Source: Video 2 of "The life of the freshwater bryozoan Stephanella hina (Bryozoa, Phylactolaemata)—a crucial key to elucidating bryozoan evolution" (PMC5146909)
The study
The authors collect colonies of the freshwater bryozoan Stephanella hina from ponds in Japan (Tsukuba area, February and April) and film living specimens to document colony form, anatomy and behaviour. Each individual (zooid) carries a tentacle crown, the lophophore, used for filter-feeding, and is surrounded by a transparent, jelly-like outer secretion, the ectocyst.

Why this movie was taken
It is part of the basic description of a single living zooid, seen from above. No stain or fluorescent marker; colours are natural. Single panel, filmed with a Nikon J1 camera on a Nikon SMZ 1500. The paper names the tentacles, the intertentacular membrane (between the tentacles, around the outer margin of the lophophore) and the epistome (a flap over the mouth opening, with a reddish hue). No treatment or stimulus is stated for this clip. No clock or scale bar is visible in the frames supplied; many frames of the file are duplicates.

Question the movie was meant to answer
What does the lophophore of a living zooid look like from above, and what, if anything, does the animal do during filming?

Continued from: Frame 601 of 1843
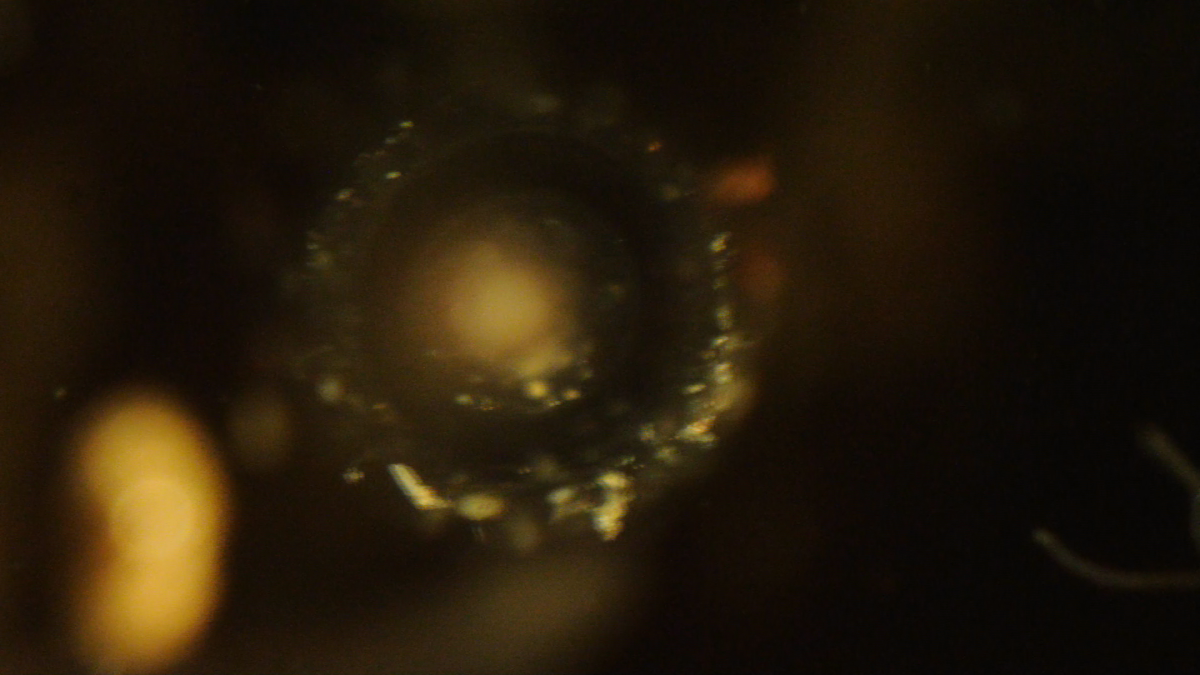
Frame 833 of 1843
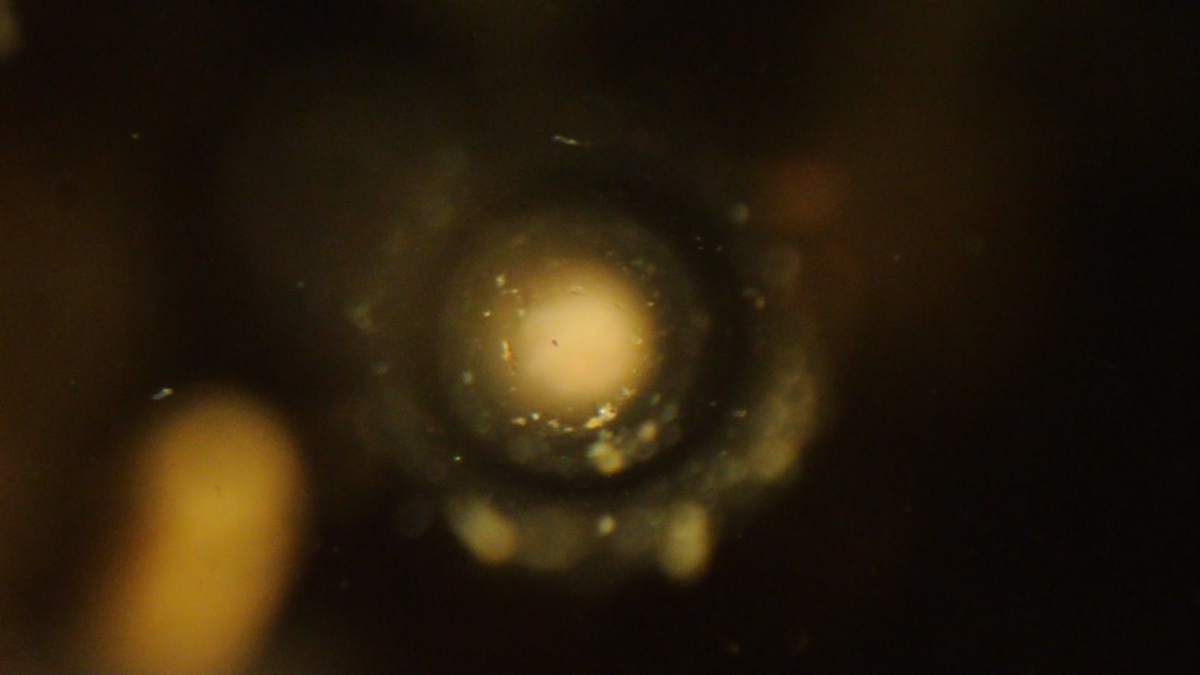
The zooid stays retracted while its whole jelly tube is swung over and back three times. In each swing the grains and pale centre lean far to one side, showing the pale tissue as an oblique column, then return within a few frames. The elongated neighbour swings with it, while a distant curled tentacle hardly moves, so the view is steady. A local push on these soft tubes, by water or a touch out of view, is more likely than the zooid's own muscles. No tentacles or epistome emerge.

As the focus moves back and forth, the withdrawn animal shows as layers. At one level the pale centre is a well-bounded disc surrounded by smooth, translucent concentric rims; at another, the rims blur and a ring of grains sharpens around the glow. The rims could be the vestibular wall folded in at the orifice, or concentric layers of the ectocyst, both described in this species (PMC7654017). A tiny dark speck over the glow sharpens with the grains, so it probably lies near their level.

At roughly matching focus, the disc is about a tenth wider later on, while the outer grain ring barely changes. The polypide may be rising or the orifice relaxing, but a small focus difference could explain this.

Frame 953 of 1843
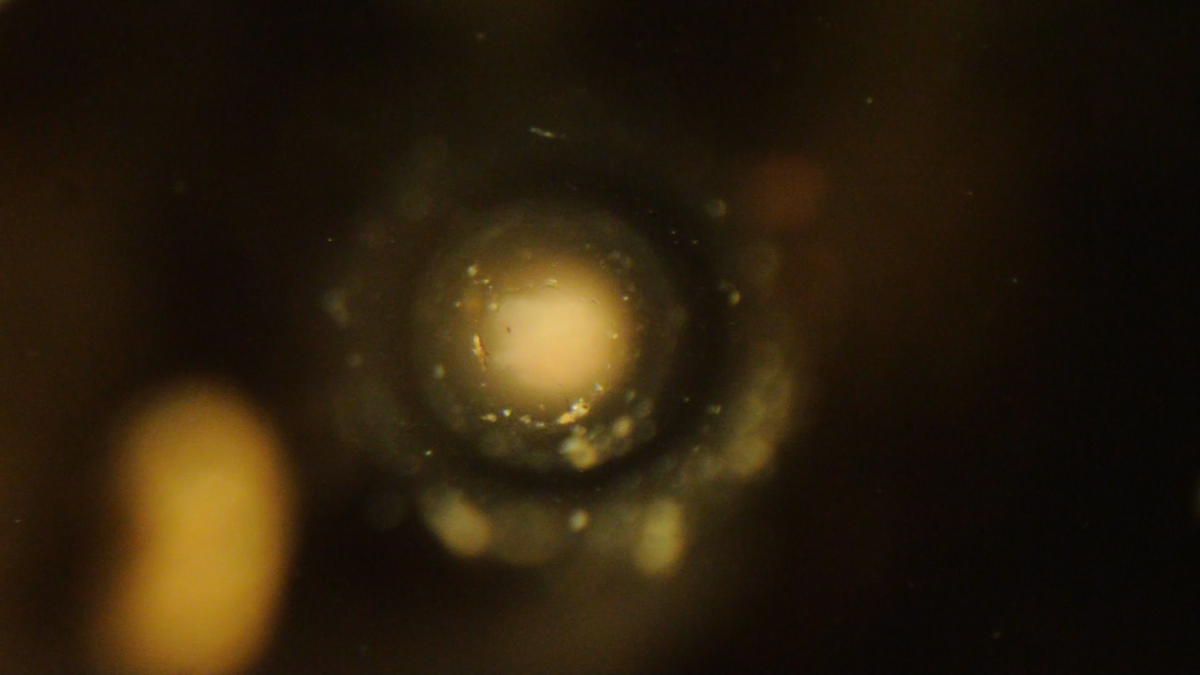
The zooid stays retracted, but late in this interval something shifts at its centre. The outer and inner grains keep their arrangement while the pale glow, round and smooth before, develops a flatter, slightly notched edge on one side. Focus on the grains is nearly constant, so tissue beneath the opening has probably changed shape, perhaps the withdrawn polypide or gut moving within the coelom. No tentacles emerge, so this is not eversion, though it could be an early adjustment.

The dark speck over the glow also creeps toward the grains on that side, starting slightly before the edge changes. It is therefore not fixed to the grain-bearing layer, as I suggested earlier; it may be loose in water or mucus, or carried by moving tissue.

A large, blurred, translucent object passes between the zooid and the elongated neighbouring body, briefly shadowing the latter. It could be a small swimming animal or drifting material. The retracted zooid shows no abrupt response to its passage.

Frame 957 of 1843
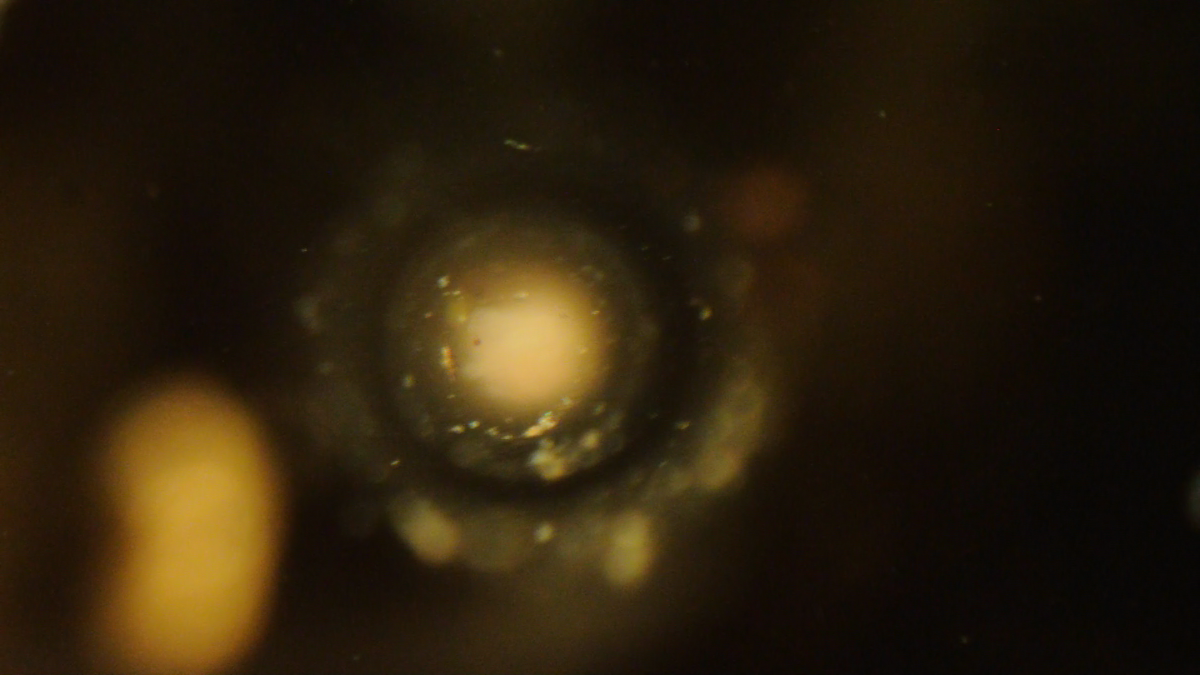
The zooid stays retracted, and its whole covering shifts as a unit with a very slight twist. The outer and inner grains keep their spacing but move further than the elongated neighbour. Several loose specks in the water appear to travel the opposite way, so the view sliding alone is a poor explanation. A passing current, perhaps from the object that just went by, or gentle contraction of the body wall could rock the animal, though depth parallax could add to it.

At the centre, the pale tissue keeps its flattened edge, which now looks squarer and slightly more notched, and a small patch beside it brightens. With the grains about equally sharp, this probably continues the shape change of the polypide or gut beneath the opening. The dark speck, which was creeping before, now holds its place among the grains. No tentacles emerge, so re-eversion has not visibly begun.

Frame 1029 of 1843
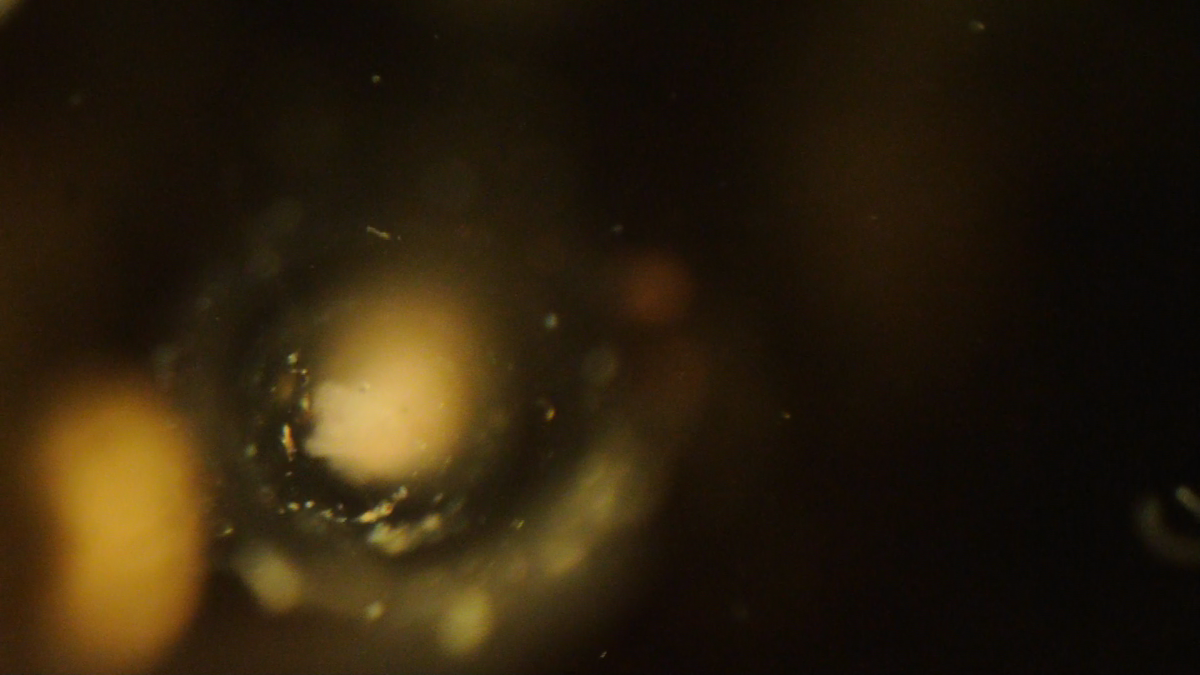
The zooid stays retracted for most of this interval, then its whole tube leans sharply at the end, exposing the pale tissue obliquely. A brief jerk comes first: the grains streak and soon return almost to their places. In the later lean, the grains and outer covering move about twice as far as the elongated neighbour, while a distant curled tentacle stays put. The view is therefore steady, and both animals are probably being pushed sideways from nearby, by a pulse of water or an unseen touch. Uneven contraction of this zooid's body-wall muscles would not readily move its neighbour.

The pale disc now looks like a short column, its base blurred and its near end sharper, with a lobed, notched edge beside the inner grains. That edge may be the tips of the folded tentacle bundle nearing the orifice, a better candidate than gut. If so, rising coelomic pressure may be starting eversion, but no separate tentacle is visible yet and tilt could mimic extension. The dark speck shifts over the pale tissue relative to the grains, consistent with lying at another depth.

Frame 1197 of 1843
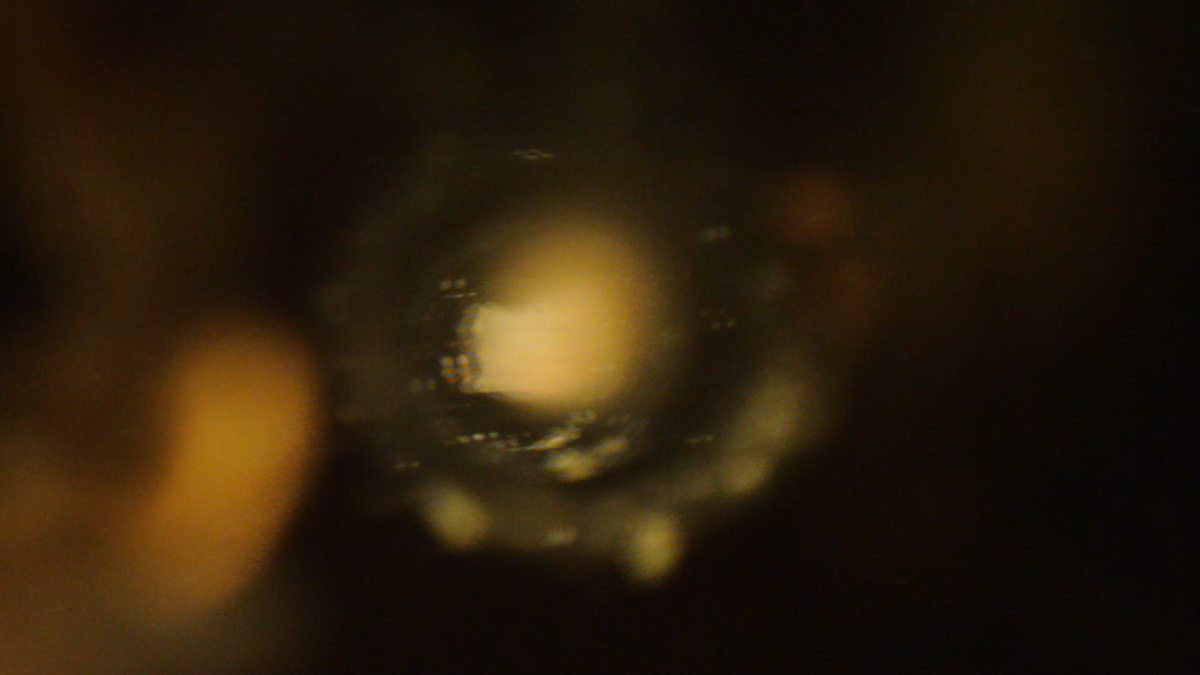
The zooid stays retracted while its tube is swung over again and again, at fairly regular intervals of roughly 28 frames. In the strongest swings the pale tissue stretches into a long oblique column and the grains move well out of place; each time it returns within about eight frames to a nearly round disc. The elongated neighbour swings too, but a distant curled tentacle hardly moves. The pushes therefore act locally on these soft tubes, probably from pulsing water or contact out of view; a regular rhythm shared with a neighbour makes spontaneous body-wall contraction unlikely. The column's length was mostly perspective, weakening last interval's hint of eversion.

Between swings, the notched edge resolves into fine parallel lines and small rounded ends. These strengthen the reading of folded tentacle tips lying just beneath the orifice. The lobe ends slightly nearer the inner grains and projects more squarely, so the bundle may be edging outward under coelomic pressure; the final motion blur makes this uncertain. No tentacle has emerged, yet the repeated swinging has not driven the animal deeper.

The last large shift combines recovery from a swing with movement of the view. The neighbour looks more curved afterwards, perhaps bending or newly tilted.

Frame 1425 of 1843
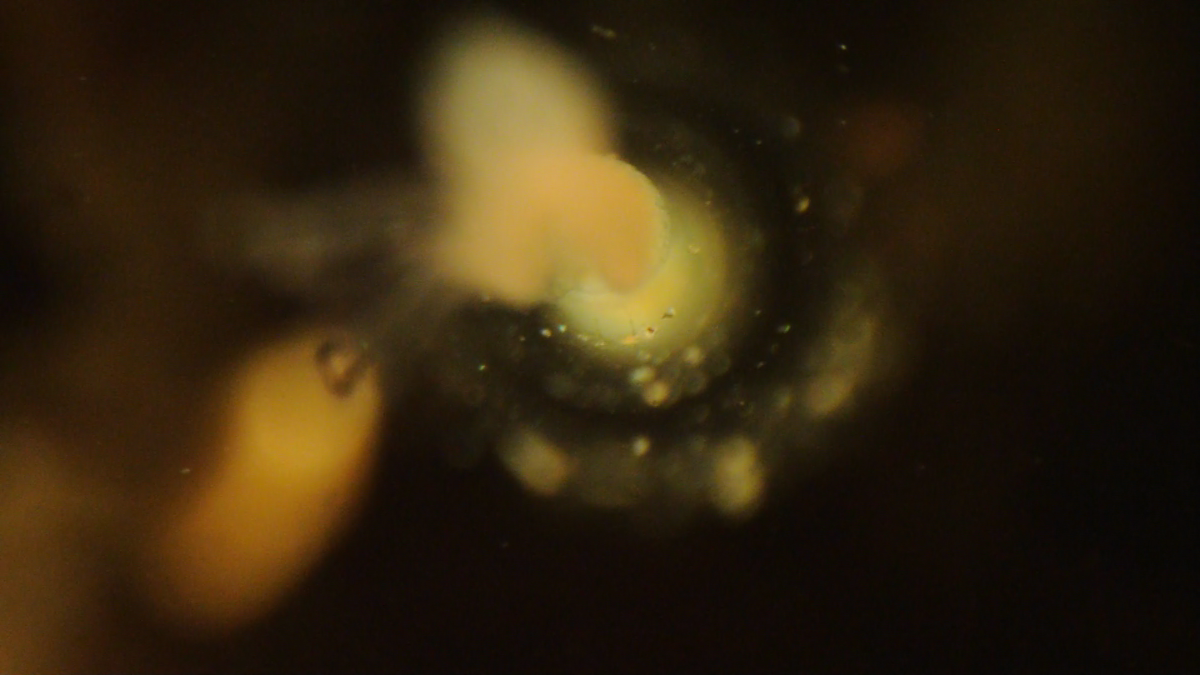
The zooid re-everts, pushing its lophophore out as a closed bundle before it begins to open. Pushes still rock its tube about every 28–32 frames, together with the neighbour and against a still background, but they do not stop the eversion. Between swings, the squared lobe first bulges past the inner grains, then lengthens into a thick column reaching over the outer grain ring. Those rings keep returning to nearly the same place, so tilt alone cannot explain this; the pale tissue was probably the folded tentacle bundle.

Circular and other body-wall muscles probably squeeze the coelom while the retractors relax, driving the polypide out. The tip blurs as it rises above the focal plane, and a rounded yellowish mass is exposed at the base, probably polypide tissue or gut seen through everted body wall.

The column also turns gradually sideways between swings. By the end, faint translucent strands, probably tentacles, splay from one side while the rest stays bundled, and a notch near its base may separate the two lophophore arms. Slower emergence than withdrawal fits hydraulic eversion against fast muscular retraction. No feeding is visible yet.

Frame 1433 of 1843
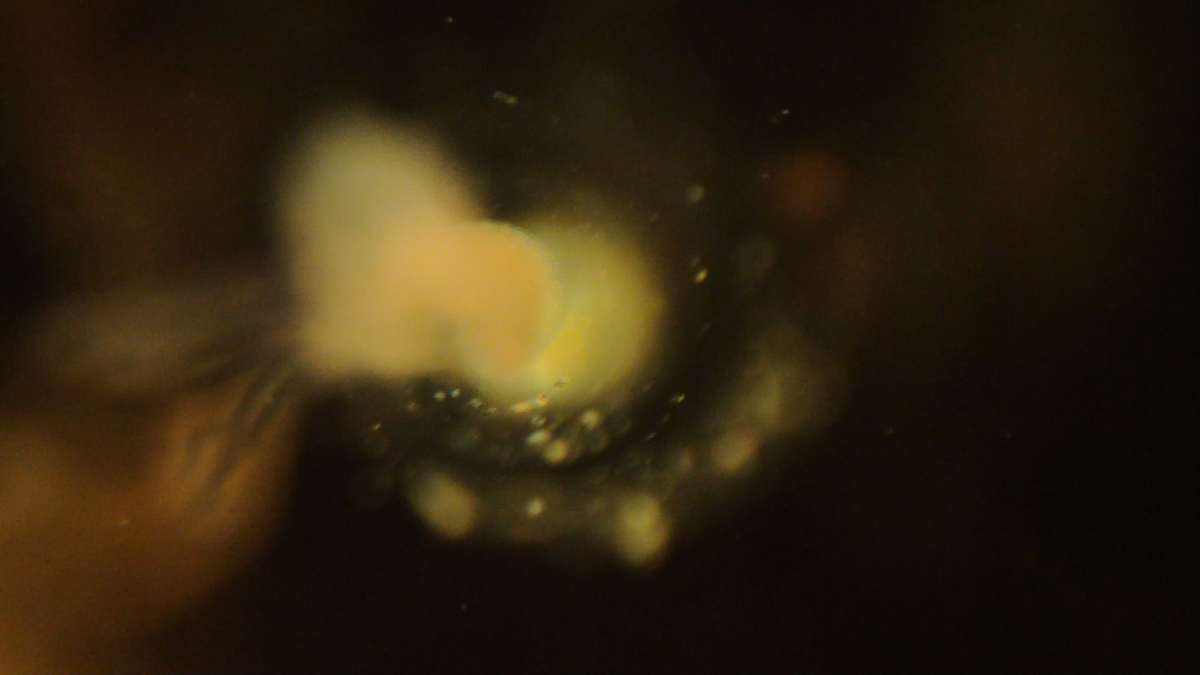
The half-everted zooid is pushed over by another sway, and its freed tentacles swing with it. Several thin shafts with curved or looped tips run from the side of the bundle across the neighbouring body, where one dark loop lay before. That loop was therefore probably a curled tentacle tip. The shafts are easier to see largely because the neighbour, itself swung aside and dimmed, now lies behind them, so this view does not show that more tentacles have been freed.

The grains, bundle and neighbour all shift in a quick slide that streaks the grains, while the background stays nearly still. The movement is thus of the animals, not the view, and it continues the regular rocking seen earlier, probably a push from water or contact out of view. The bundle's far end leans outward and more of the rounded yellowish mass shows at its base, as expected when the tube tips; coelomic pressure may also be pushing the polypide further out, but the tilt hides any small advance. The crown is not yet open, and no feeding is visible.

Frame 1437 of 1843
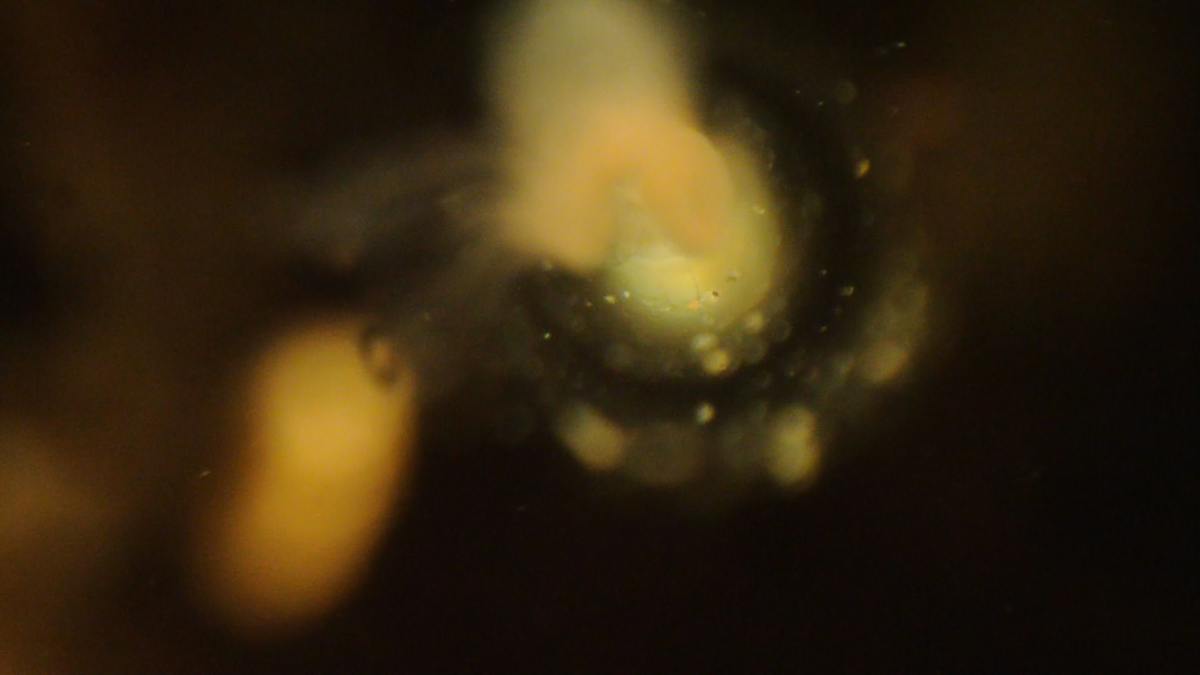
The zooid swings back upright with its half-everted crown, and the two lophophore arms become easier to tell apart. The grains, crown and neighbour rebound together while the background hardly moves, and the tube comes to rest more upright than before the last push, so the large movement is probably recoil rather than a turn by the zooid's own muscles. With the crown now seen more from above, the notch near its base becomes a deep arch straddling the yellowish mass. That mass, exposed mainly along one flank before, now shows between the arch's limbs. This fits the horseshoe base of the lophophore over gut or everted body wall, although the new angle could reveal an existing gap without the arms moving apart.

Continued coelomic pressure probably keeps the polypide out. Faint strands still trail from one side and now show against open water, so the bright neighbour did not create their appearance. They are probably tentacles already freed, but the far end stays bundled and blurred above focus. The crown has not fully opened, and no feeding is visible.

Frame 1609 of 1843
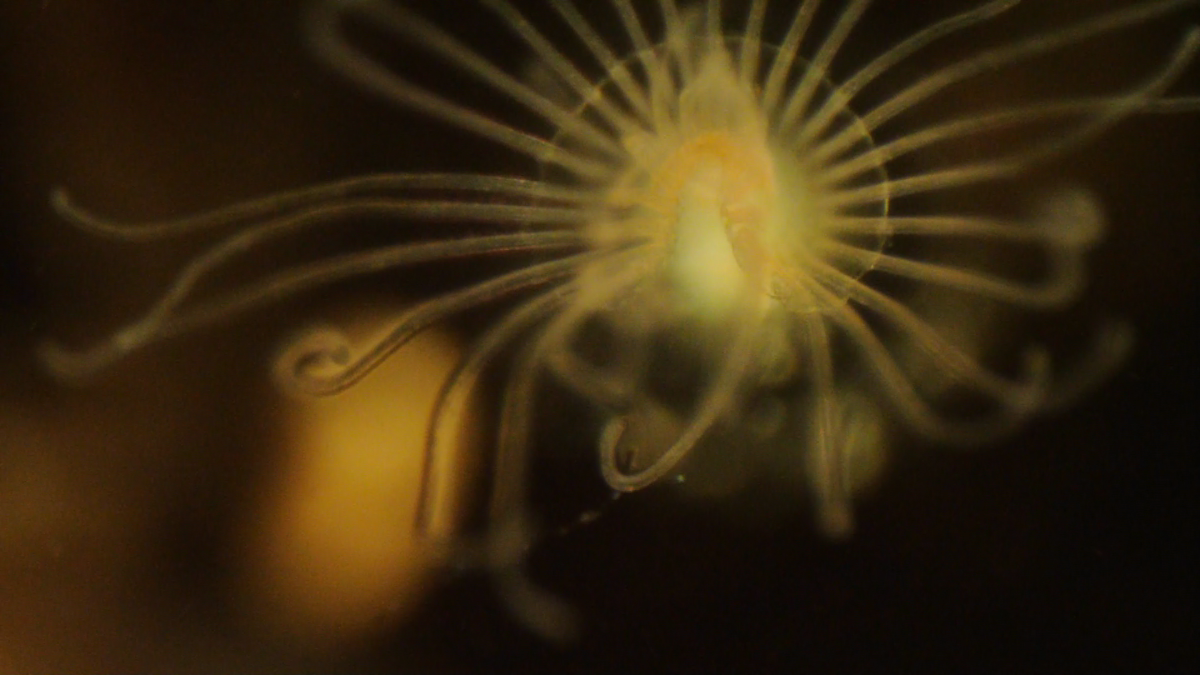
The zooid completes its eversion by unfurling the bundled tentacles into an open crown, then holds the feeding posture. Spreading occupies roughly the first half of the interval: the flanks splay while the oral tentacles are still crowded, then the oral fan separates and the intertentacular membrane comes into view as a scalloped margin. Focus also moves up from the grains to the crown, so some of this clarity is optical. Continued coelomic pressure probably extends the hollow tentacles while their muscles adjust the spread. The earlier arch is now confirmed as the horseshoe base, with the reddish epistome at its bend and the yellowish mass, probably gut, between its arms.

Once open, the crown changes little, but one tentacle over the neighbouring body tightens its hook into a spiral while most of its shaft holds position, favouring active flexing. Curled tips return soon after eversion, so they seem a habitual posture.

A particle string reappears near an anal-side hook; mucus, waste or drifting debris could explain it. No capture or swallowing is visible.

